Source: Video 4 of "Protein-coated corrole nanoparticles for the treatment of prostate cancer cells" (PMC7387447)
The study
The authors make nanoparticles with a core of a gallium corrole, (2)Ga, coated with human serum albumin (HSA). They add them to cultured human prostate cancer cells (DU-145) and test how the corrole enters the cells and how it affects them.

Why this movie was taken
It is part of the tests of reactive oxygen species (ROS) in treated cells. Live DU-145 cells were incubated for 30 min with 10 µM CellROX Green, a fluorescent ROS indicator that the authors say accumulates mainly in the nucleus (brighter when ROS rise), and washed three times. Then 20 µM (2)Ga/HSA nanoparticles were added at the moment imaging began (t = 0). One greyscale panel shows the green (FITC filter) channel, by widefield fluorescence on an IN Cell Analyzer 2000, ×20 objective. There are 16 frames, 1 min apart; the printed clock runs from 00:00:00 to 00:15:00, read as 15 min (the video legend says 10 min). No scale bar is given.

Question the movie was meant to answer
Does the ROS signal in the cells change after the nanoparticles are added, and if so, when and in which cells?

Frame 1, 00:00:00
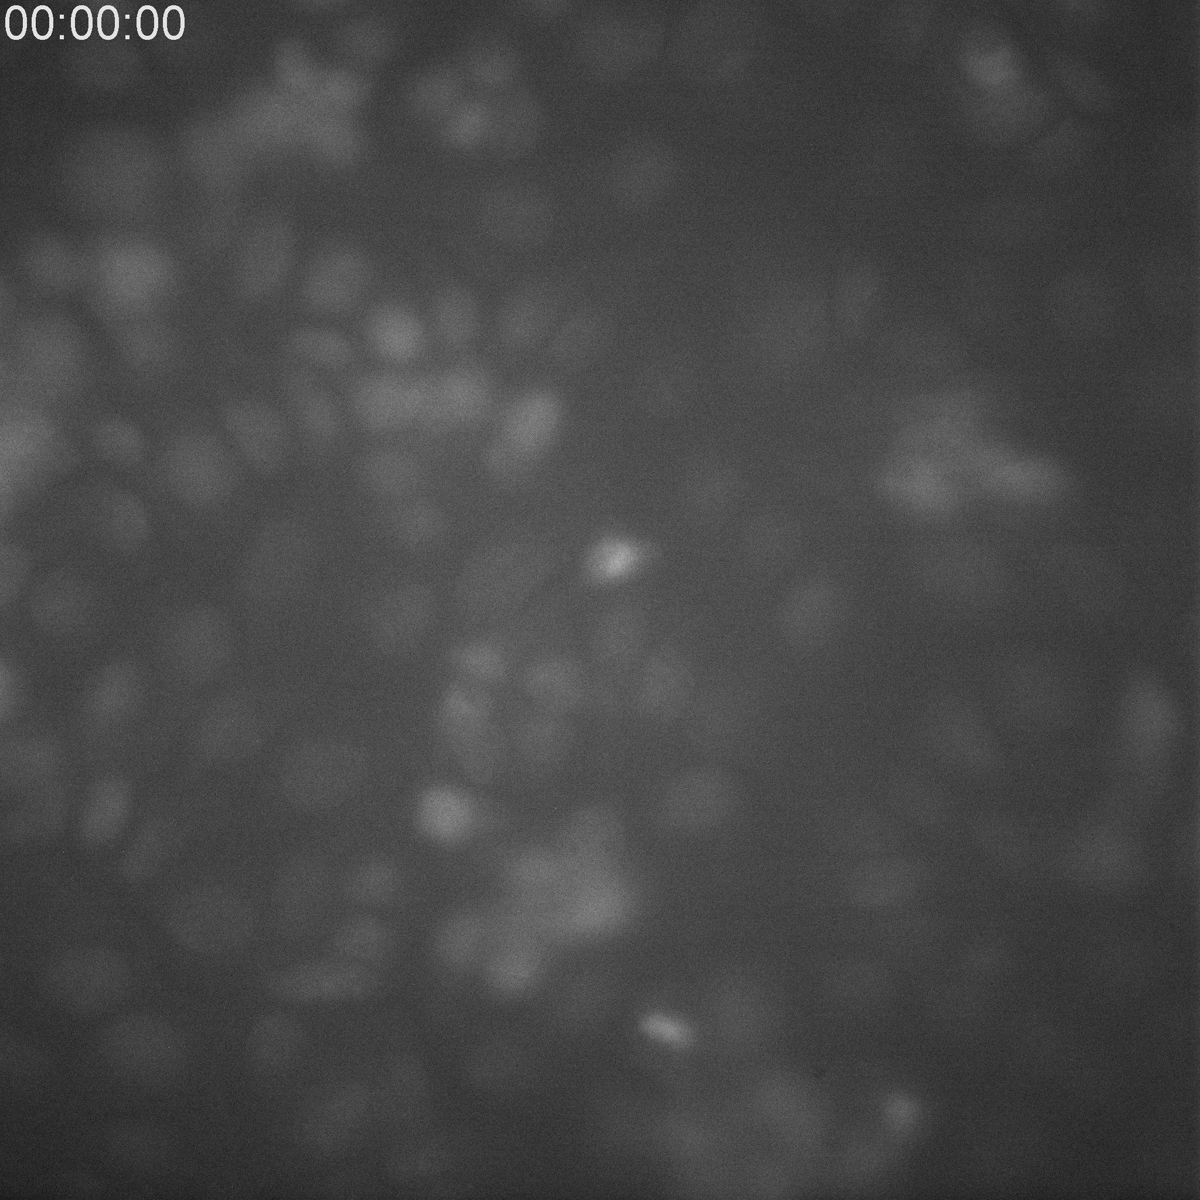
These DU-145 prostate cancer cells are at the start of the test, with low ROS signal in most cells before the nanoparticles have had time to act. Like other carcinoma cells, they constantly make some superoxide and peroxide, mainly in mitochondria and through NADPH oxidases, and antioxidants such as glutathione, catalase and peroxiredoxins remove it. CellROX Green reports the balance: it is weakly fluorescent until oxidised, then binds DNA and brightens (PMC13407569), so it marks nuclei and tends to accumulate rather than reverse.

Most cells here show only faint, rounded or oval signals, probably nuclei carrying basal oxidised dye. Cells in crowded groups look brighter, though stacked cells and out-of-focus light could add to that. A few isolated, compact cells are clearly brighter, including one near the centre of the field; they are perhaps stressed or dying, with condensed chromatin, and were bright before any treatment effect could be expected.

The albumin-coated corrole should meet the cells almost at once. In a companion recording of DU-145 cells given the same dose, corrole fluorescence rims the cells from the first image and appears inside them within one to two minutes; endocytosis is a likely route, but is not shown. The experiment asks whether the corrole then pushes ROS beyond what the cells can clear. Gallium corroles can also act as photosensitisers, so the imaging light itself might contribute to any rise.

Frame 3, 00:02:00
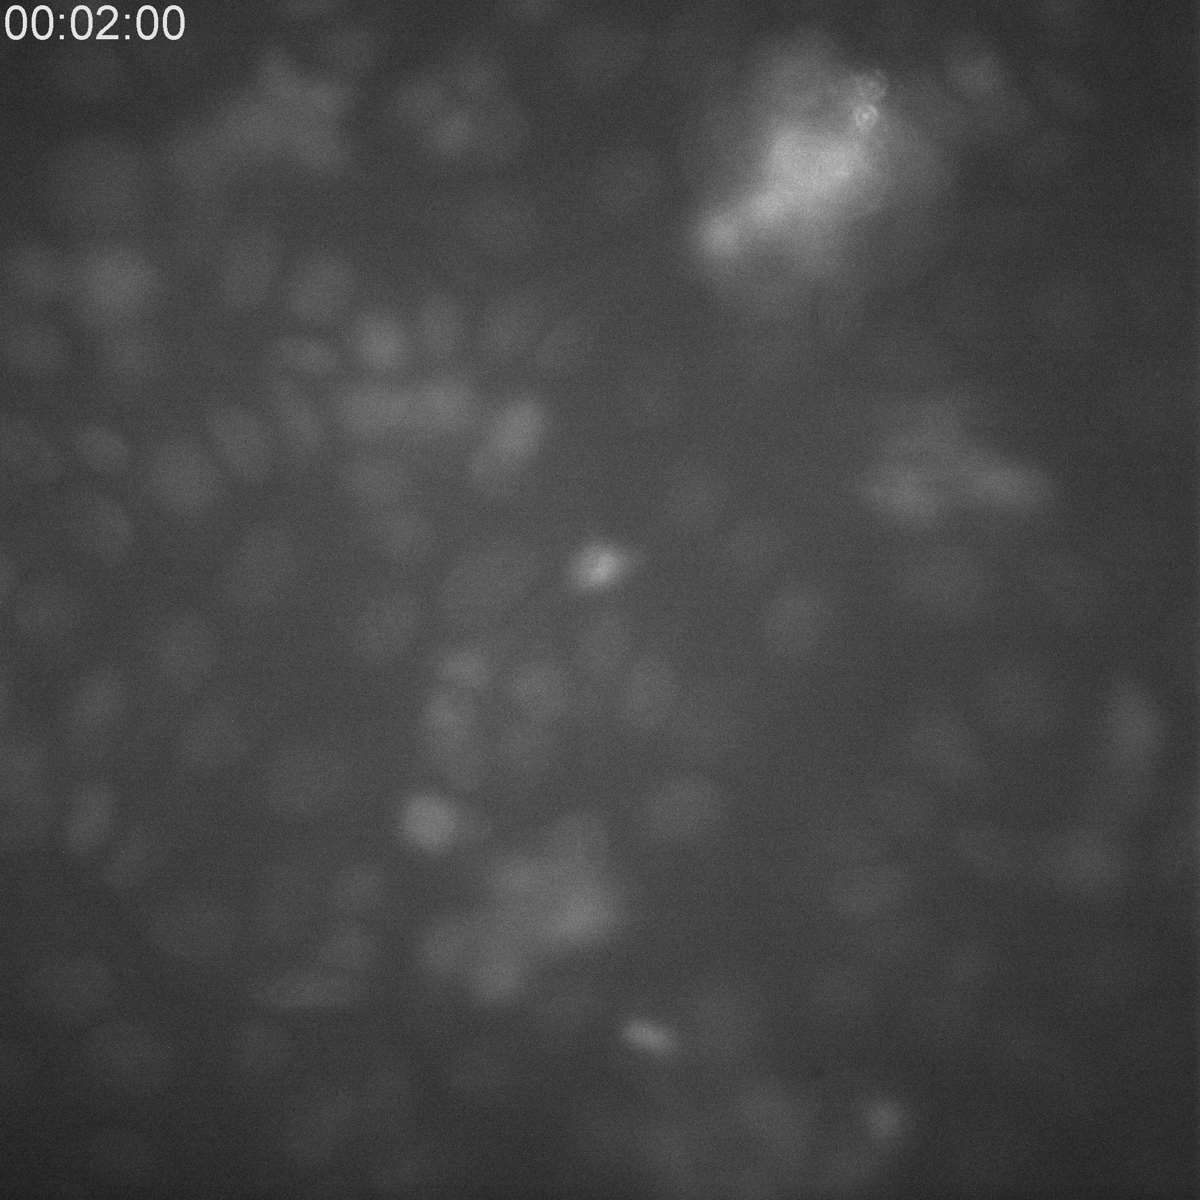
The attached DU-145 cells have not raised their ROS signal in these first two minutes: their nuclei dip slightly and then hold level, and the few cells that were already bright, such as the compact one near the centre, get no brighter. That fits a system still at baseline. In the companion uptake recording at this dose, corrole is already reaching cell interiors by one to two minutes, so the quiet start need not mean that the cells are still empty of it. More probably, corrole inside has yet to disturb the source of ROS, or any small early rise is still within reach of glutathione and the peroxiredoxins.

The large bright mass that appears among the dim cells between one and two minutes is probably not a local ROS burst. It arrives whole within a minute, where only faint nuclei lay before, and has a blurred halo and small ring-like bodies. It is more likely a loose clump of detached, perhaps dying cells carrying oxidised dye, drifting in over the layer; a nanoparticle aggregate is less certain but possible. Similarly, a bright haze at the left edge was gone by one minute, uncovering ordinary dim nuclei, so it was probably floating material too.

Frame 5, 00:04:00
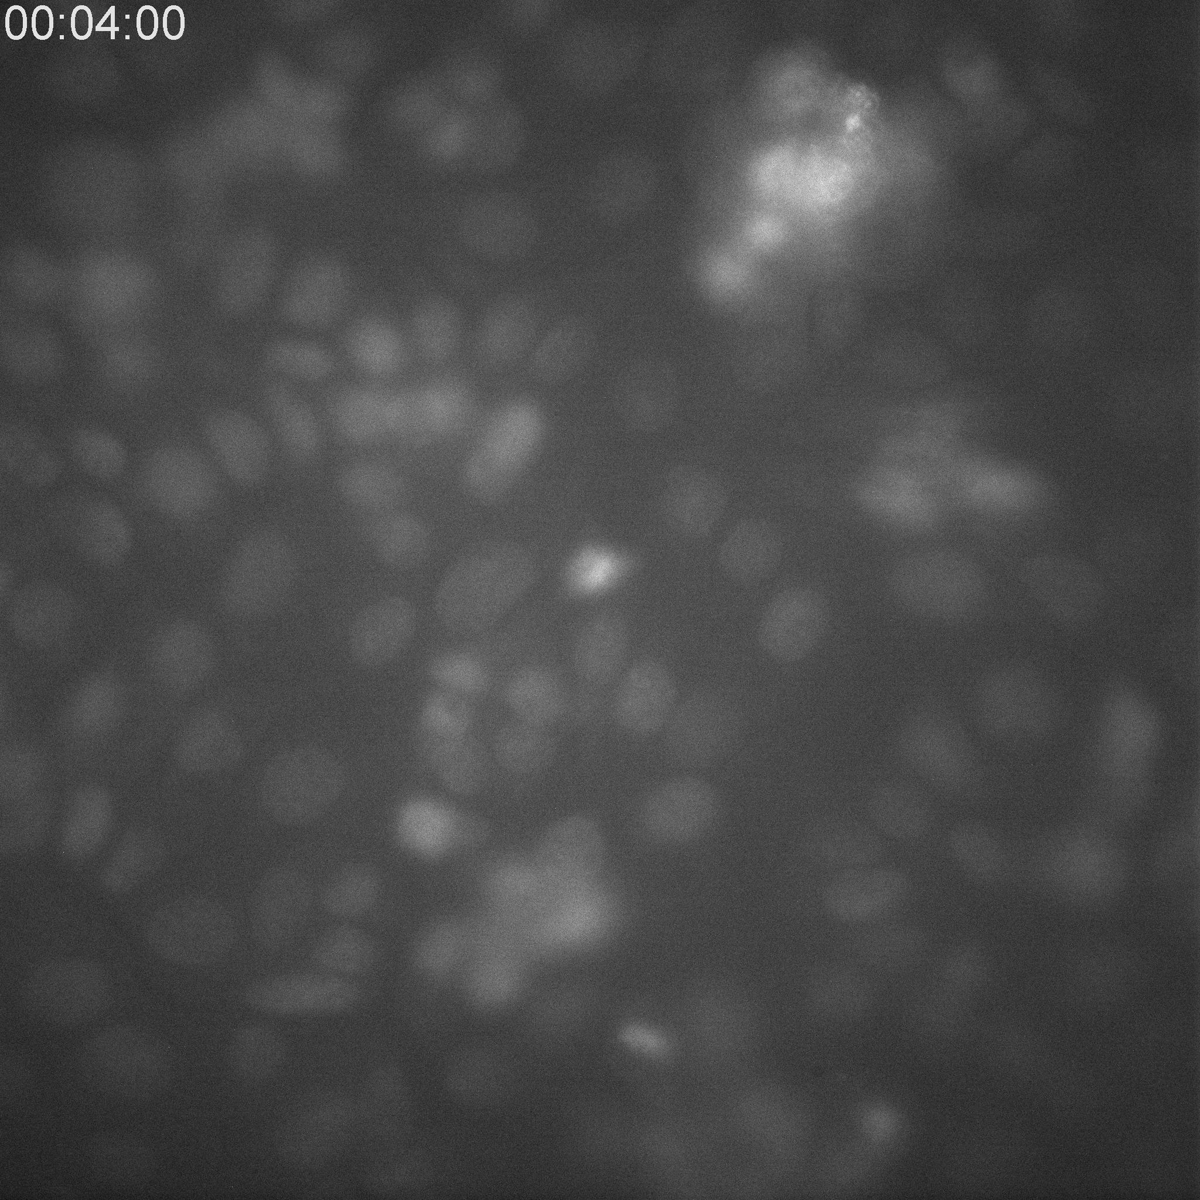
The DU-145 layer starts to build up oxidised CellROX Green. After the flat first two minutes, nearly every measured nucleus gains at three minutes and again at four, by about half in all above its surroundings. Isolated and crowded cells start together, including near-invisible nuclei around the bright compact cell, which itself brightens. A shared start suits particles reaching every cell through the medium. Nuclear edges sharpen along with the gain, so better focus inflates it, but stacked groups that stay blurred brighten too. Because oxidised dye persists, steady basal ROS or constant imaging light alone should have raised the signal from the first minute, so oxidation has probably sped up. Companion recordings offer a candidate trigger: at this dose cytosolic calcium surges at about two to four minutes, but not with albumin alone. Calcium can stimulate ROS production in mitochondria and by several enzymes (shown in brain cells, PMC11668289); whether it does so here is a guess. Corrole inside the cells, excited by light, is another possibility.

The large clump stays over the layer while its lower end shifts and resolves into rounded lobes, which supports a loose cell cluster settling or rearranging. Its small ring-like bodies now appear as compact specks, so the rings were probably out-of-focus particles or cell fragments rather than real ring-shaped structures.

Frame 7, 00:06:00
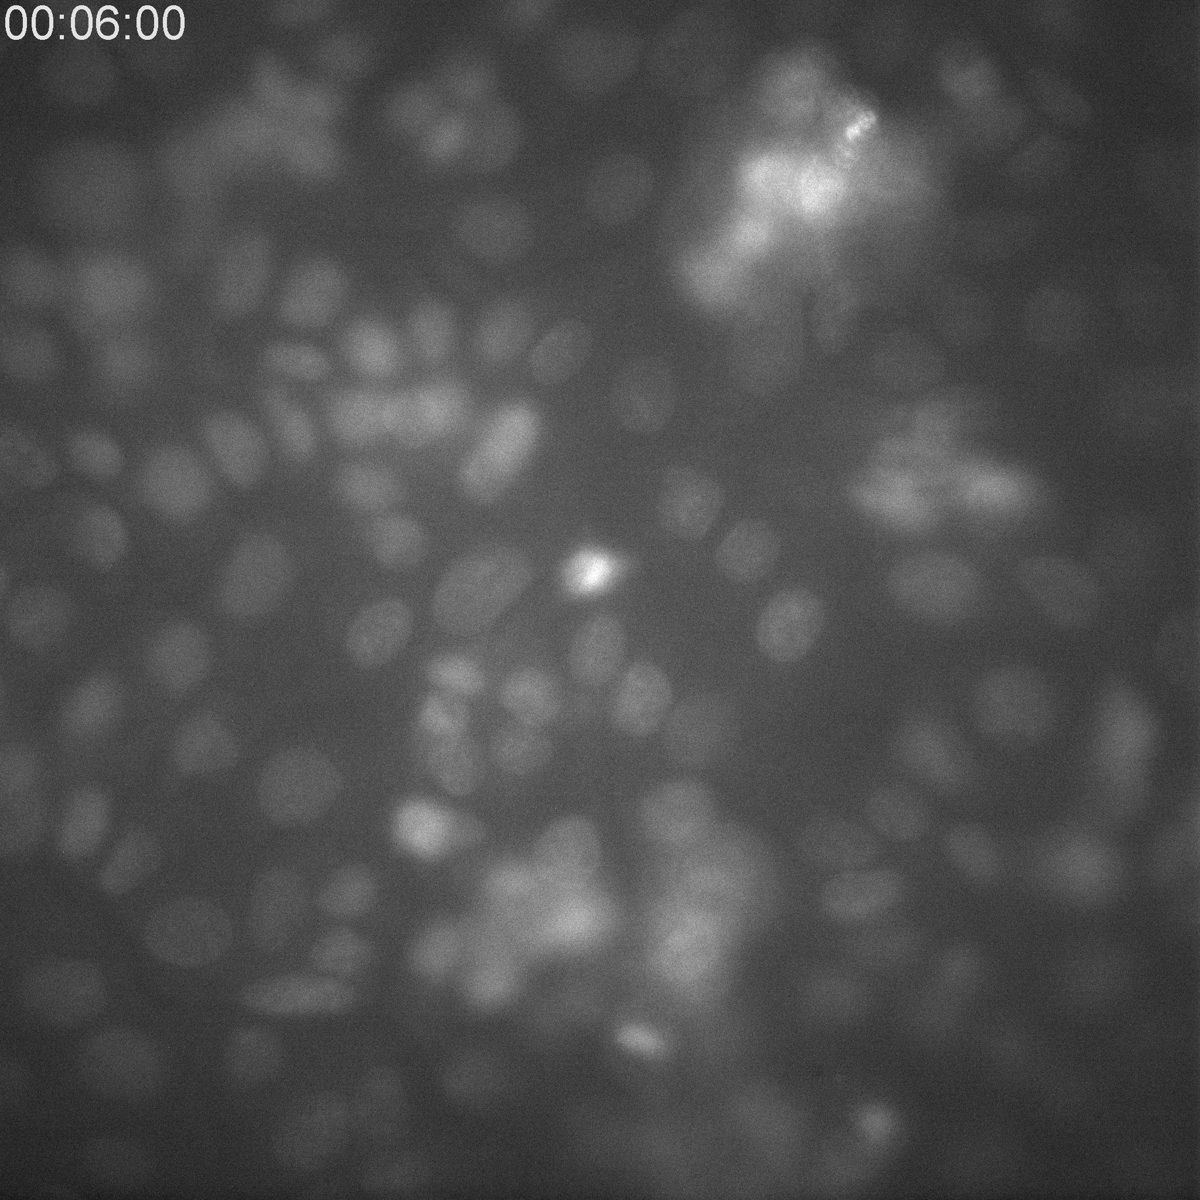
The attached DU-145 cells now hold more oxidised CellROX Green, and the rise is clearly real and layer-wide. Every measured nucleus brightens at both five and six minutes, in isolated and crowded cells alike, adding about half again to its signal above the surroundings, and the compact bright cell near the centre also gains. Some edges still sharpen, but stacked cell groups that stay blurred brighten too, so focus alone cannot explain the change. Each minute now adds more than each minute did at three to four, so the oxidation rate itself is still increasing. Probably radical production inside the cells has gone up, with each newly oxidised dye molecule adding to the DNA-bound pool. Whether internalised corrole or light acting on the corrole drives this cannot be separated here.

The new blurred mass beside the lower cell group is probably another floating cell clump, not a local ROS burst: it is absent at five minutes and complete at six. The earlier clump remains, its lower end and bright specks still shifting, as expected for loosely held material.

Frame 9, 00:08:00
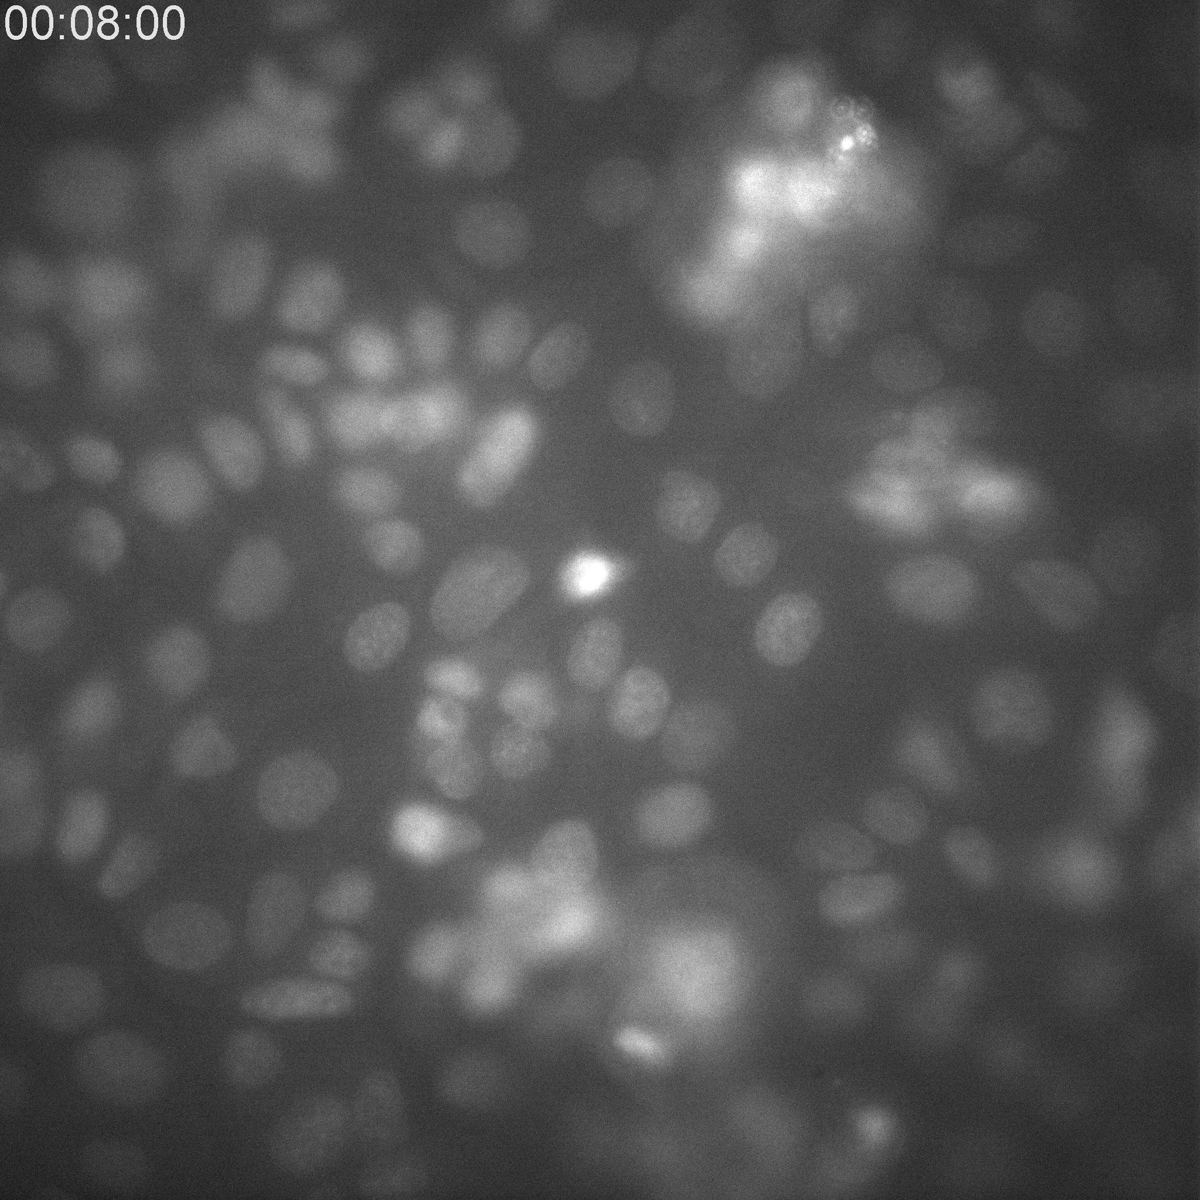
The DU-145 layer keeps accumulating oxidised CellROX Green, with nuclei gaining by a further two-fifths from six to eight minutes. The climb is now almost even from minute to minute, without a jump, which fits oxidation continuing at a raised rate; a bound, persistent product keeps accumulating even when ROS production has merely levelled off higher. Many nuclei now look mottled, as expected for dye on unevenly packed chromatin, but improving focus also helps reveal this.

The cells differ in degree: the bright cell above the lower group gains visibly while many neighbours remain dim, although those neighbours are rising too. The compact cell near the centre has reached the display limit at its core, so its further rise can no longer be followed. Cells already under stress may have less antioxidant reserve, though condensed chromatin or greater dye loading could exaggerate their signal.

The floating mass beside the lower group rounds up and shifts, uncovering an ordinary oval nucleus, which supports loose material over the layer. The larger clump's specks show rings again, consistent with particles moving through focus.

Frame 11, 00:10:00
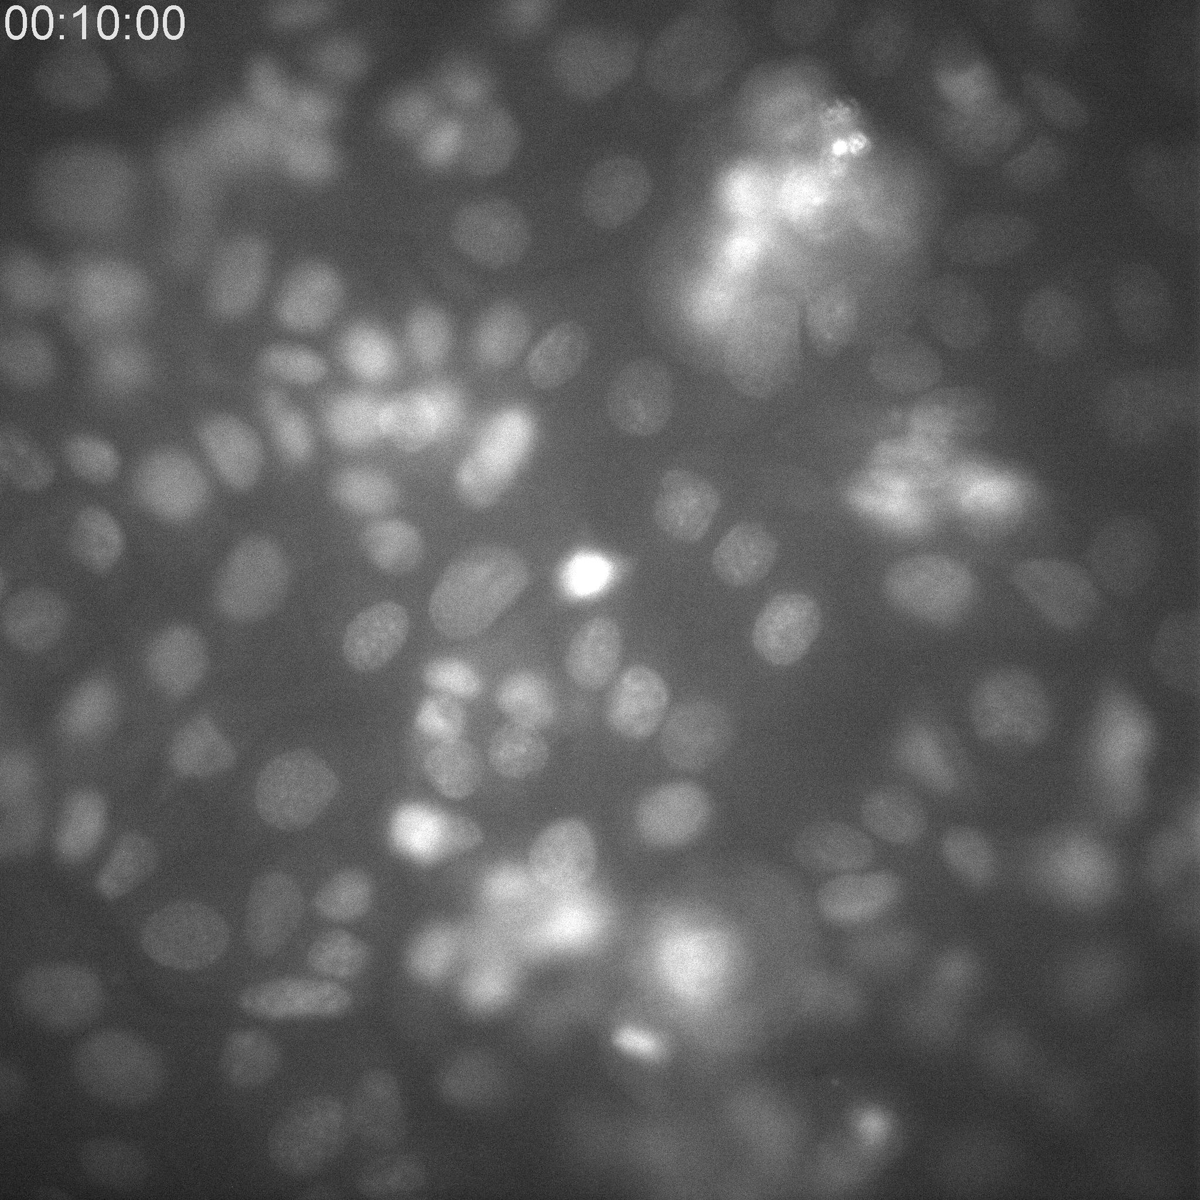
The attached DU-145 cells continue to accumulate oxidised CellROX Green at a steady pace, without a burst or clear plateau. Nuclei gain at nine minutes and again at ten, by about a third in all after allowing for their surroundings, across isolated and crowded cells. The spaces between cells also lighten, so shared haze adds to the visible change without explaining it. The bright cell above the lower group gains noticeably. The compact central cell now reads as a larger white spot, but its signal is beyond the display limit, so this is probably more glare rather than nuclear swelling.

Which radical oxidises the dye is not resolved. CellROX Green is used as a general radical indicator in mammalian cells (PMC13407569), whereas in bacteria it reported superoxide but not hydroxyl radicals generated from peroxide (PMC5359317).

Attached nuclei keep their size and mottled chromatin, with no visible new condensation, so any oxidative load has not yet produced visible nuclear collapse. The oval body beneath the large clump brightens as the clump's lower end shifts over it, probably from overlying light rather than local ROS.

